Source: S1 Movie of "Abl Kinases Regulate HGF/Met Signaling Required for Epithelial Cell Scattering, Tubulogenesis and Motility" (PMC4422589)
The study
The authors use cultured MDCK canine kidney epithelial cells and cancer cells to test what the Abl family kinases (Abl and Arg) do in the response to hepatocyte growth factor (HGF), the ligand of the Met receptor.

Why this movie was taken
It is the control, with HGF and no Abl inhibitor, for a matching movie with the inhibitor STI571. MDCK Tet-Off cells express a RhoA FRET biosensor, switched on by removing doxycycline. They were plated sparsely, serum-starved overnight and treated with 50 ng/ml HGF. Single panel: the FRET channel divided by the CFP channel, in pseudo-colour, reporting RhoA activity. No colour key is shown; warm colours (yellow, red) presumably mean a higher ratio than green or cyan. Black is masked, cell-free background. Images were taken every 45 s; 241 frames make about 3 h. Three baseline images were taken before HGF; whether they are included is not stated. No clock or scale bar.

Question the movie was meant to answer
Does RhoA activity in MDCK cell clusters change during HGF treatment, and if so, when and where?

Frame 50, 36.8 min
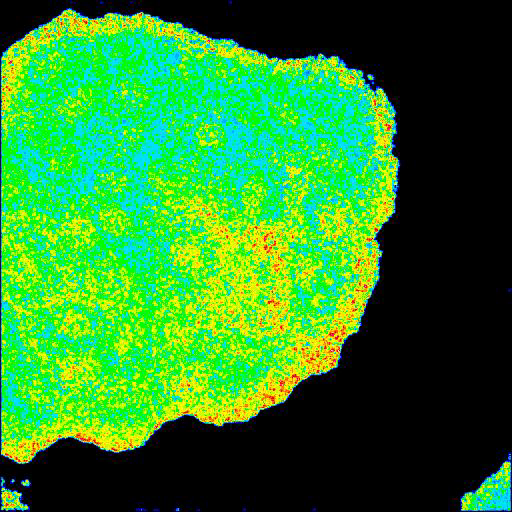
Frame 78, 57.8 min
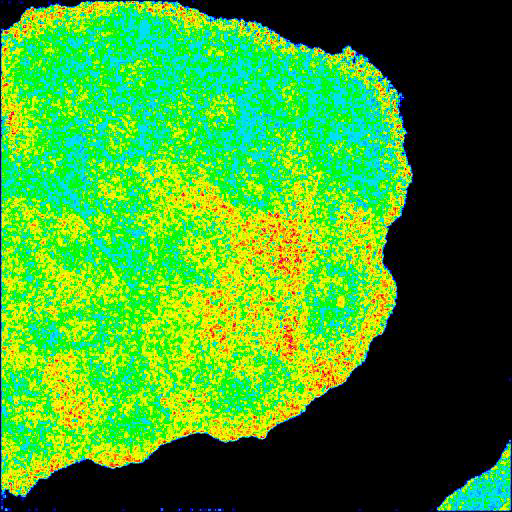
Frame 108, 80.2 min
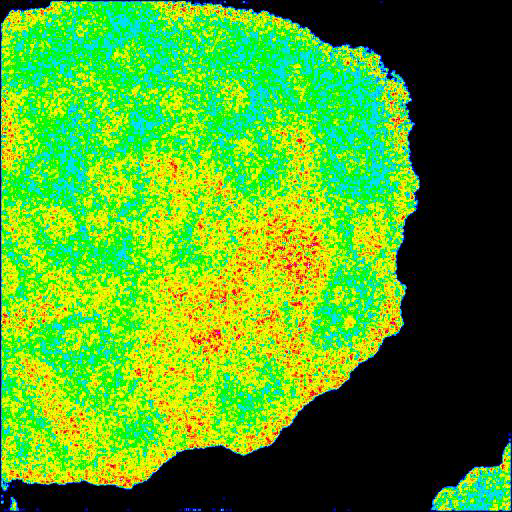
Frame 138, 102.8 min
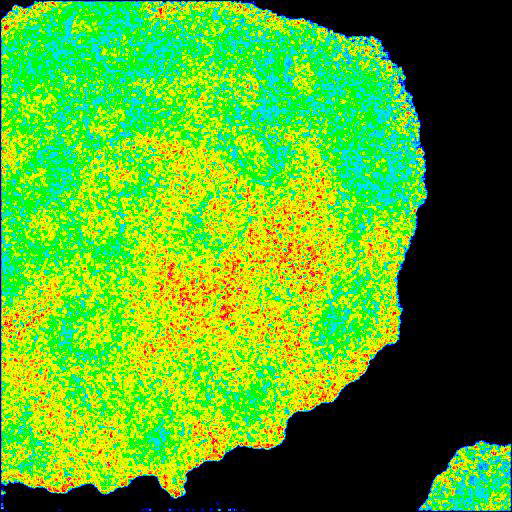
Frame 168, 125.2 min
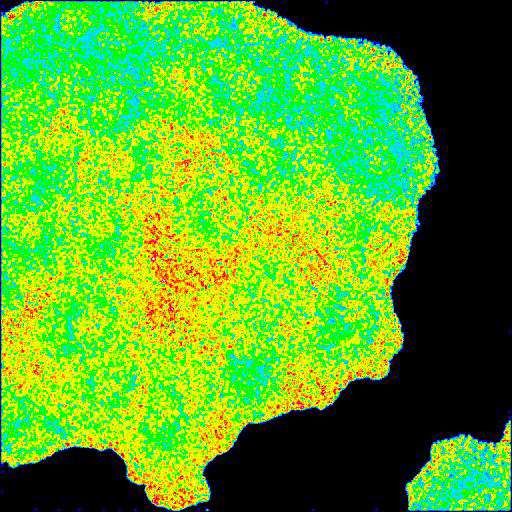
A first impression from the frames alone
Isolated biosensor-positive specks appear ahead of the margin shortly before a lobe grows into the same place. Seen: tiny specks appear beyond the lower margin at about 72-76 min. A larger irregular island-like speck is present at 81.8 and 87 min. By 92 min a small lobe of the margin has reached about that position, and this part of the edge later becomes the RhoA-active projection and necked lobe. Inference: the cell may already have extended a very thin lamella, with only its thicker ruffle passing the intensity mask. Alternatively the lobe may grow toward a membrane fragment, a retraction fibre or a small process from outside the field. If it is a hidden lamella, the protrusion began 10-20 min before the ratio image shows it, and the apparent timing of RhoA relative to protrusion is wrong.

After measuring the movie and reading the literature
Floating specks probably outline a masked neighbouring cell
In one movie, specks that seem to float ahead of a growing cell cluster add up to an arch standing on a faint patch at the picture's lower edge, so they are probably the visible rim of one dim neighbouring cell that the image mask removed, not a hidden front of the cluster.

The test that would settle this, the unmasked CFP or YFP images, cannot be run: every movie and figure overlay is masked. What follows rests on one episode in one movie.

Small islands do appear below the MDCK cluster from 72 min, reach 278 pixels at about 83 min, flicker, and fade by about 103 min. The first reader's placement needs correction. At 92 min the young lobe lies beside the islands; most of their positions are covered only at 108-120 min, and the right limb never is.

Added together, the islands form an arch that opens toward the bottom of the picture. The lowest image rows hold a faint band beneath it, present from 22 min and drifting slowly. All 44 measured islands lie over this band, which is 19% of the searched width; they are repeated views of one structure, so this counts as one match. The simplest reading is the rim of one dim neighbouring cell whose interior the mask removed.

The same signature appears where the answer is visible. In the STI571 movie a cell retreats through the lower edge, the interior goes black, the edge rows keep a faint band, and isolated pieces appear there. The DMSO control movie has a similar band; the GNF2 movie has none. None of the three other movies showed specks that were followed by a lobe.

Is the hidden sheet instead part of the cluster? Just before the lobe reached the image edge, the rows ahead of its tip were only weakly filled, less than the neighbour band. That speaks against a strong hidden front, although the gap itself stays masked. The proposed 10-20 min error in the timing of RhoA and protrusion is therefore not supported, but not excluded.

Several results go against my reading. The top border does not leak, so why the lower rows do is unknown. A separate speck drifts over open ground late in the movie, so fragments can occur. No cell body enters the field at this site.

The band fades as the lobe arrives, which recalls contact inhibition (PMC4509518). But it had dipped earlier with no lobe near, and contact is not seen, so this is only a weak lead. Guidance of the lobe by the specks is untested, and their colour cannot be read as RhoA activity at such low signal (PMC8418531).

The paper describes masking but, in what I read, not this event; Fig 5 shows only 0 and 3 h. The modest lesson is that black in this movie need not mean cell-free.

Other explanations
(a) Hidden lamella of the cluster: about 10%. For: thin sheets can fall below a mask. Against: at f136-145, with the lobe tip at y about 497, border rows just below it (x 160-183) pass 0.02-0.23, versus 0.02-0.06 in empty border, weaker than the neighbour band (0.41-0.44), so no strong sheet runs ahead of the tip. The visible cell at right shows a border outline only 1-9 px ahead of row 504 in 10 of 11 windows (20 px in one). The arch is open toward the image edge. The test is partial: the gap itself is masked.
(b) Membrane fragment, retraction fibre or debris: about 15%. For: changing shape, disappearance, and a separate drifting speck at f217-241. Against: 44 of 44 specks stay over the older band.
(c) Noise, compression or registration: about 5%. Against: bright coherent structures; but their isolation is a mask effect.
(d) Specks guide the lobe: not shown, one event, no perturbation.
(e) High RhoA in specks: cannot be judged; 8-36% warm pixels in f105-119, at the mask limit.

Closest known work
Nearest opened: PMC8418531 (passages): low signal at cell edges and mask limits creates ratio artefacts; differs in treating ratio bias, not a whole lamella removed with its rim left. Left as new: only this instance. PMC4509518 (passages): protrusions collapse after contact; differs - contact is imaged there. PMC10483614 (passages): 3D cancer clusters extend protrusions toward each other; differs in system, time scale and numbers. PMC8784505, PMC2927909: seen in search results, not opened.

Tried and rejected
Compression noise: rejected. Mask change for the whole frame at f108: cluster area unchanged. Lobe on the specks by 92 min: rejected. General leak at all image borders: rejected, the top does not leak; left and bottom rates include real masked objects. A strong hidden cluster sheet ahead of the lobe tip: not found. Withdrawal on contact: downgraded after finding the earlier dip. RhoA level of specks: not measurable. Literature searches gave no closer match in the results returned.

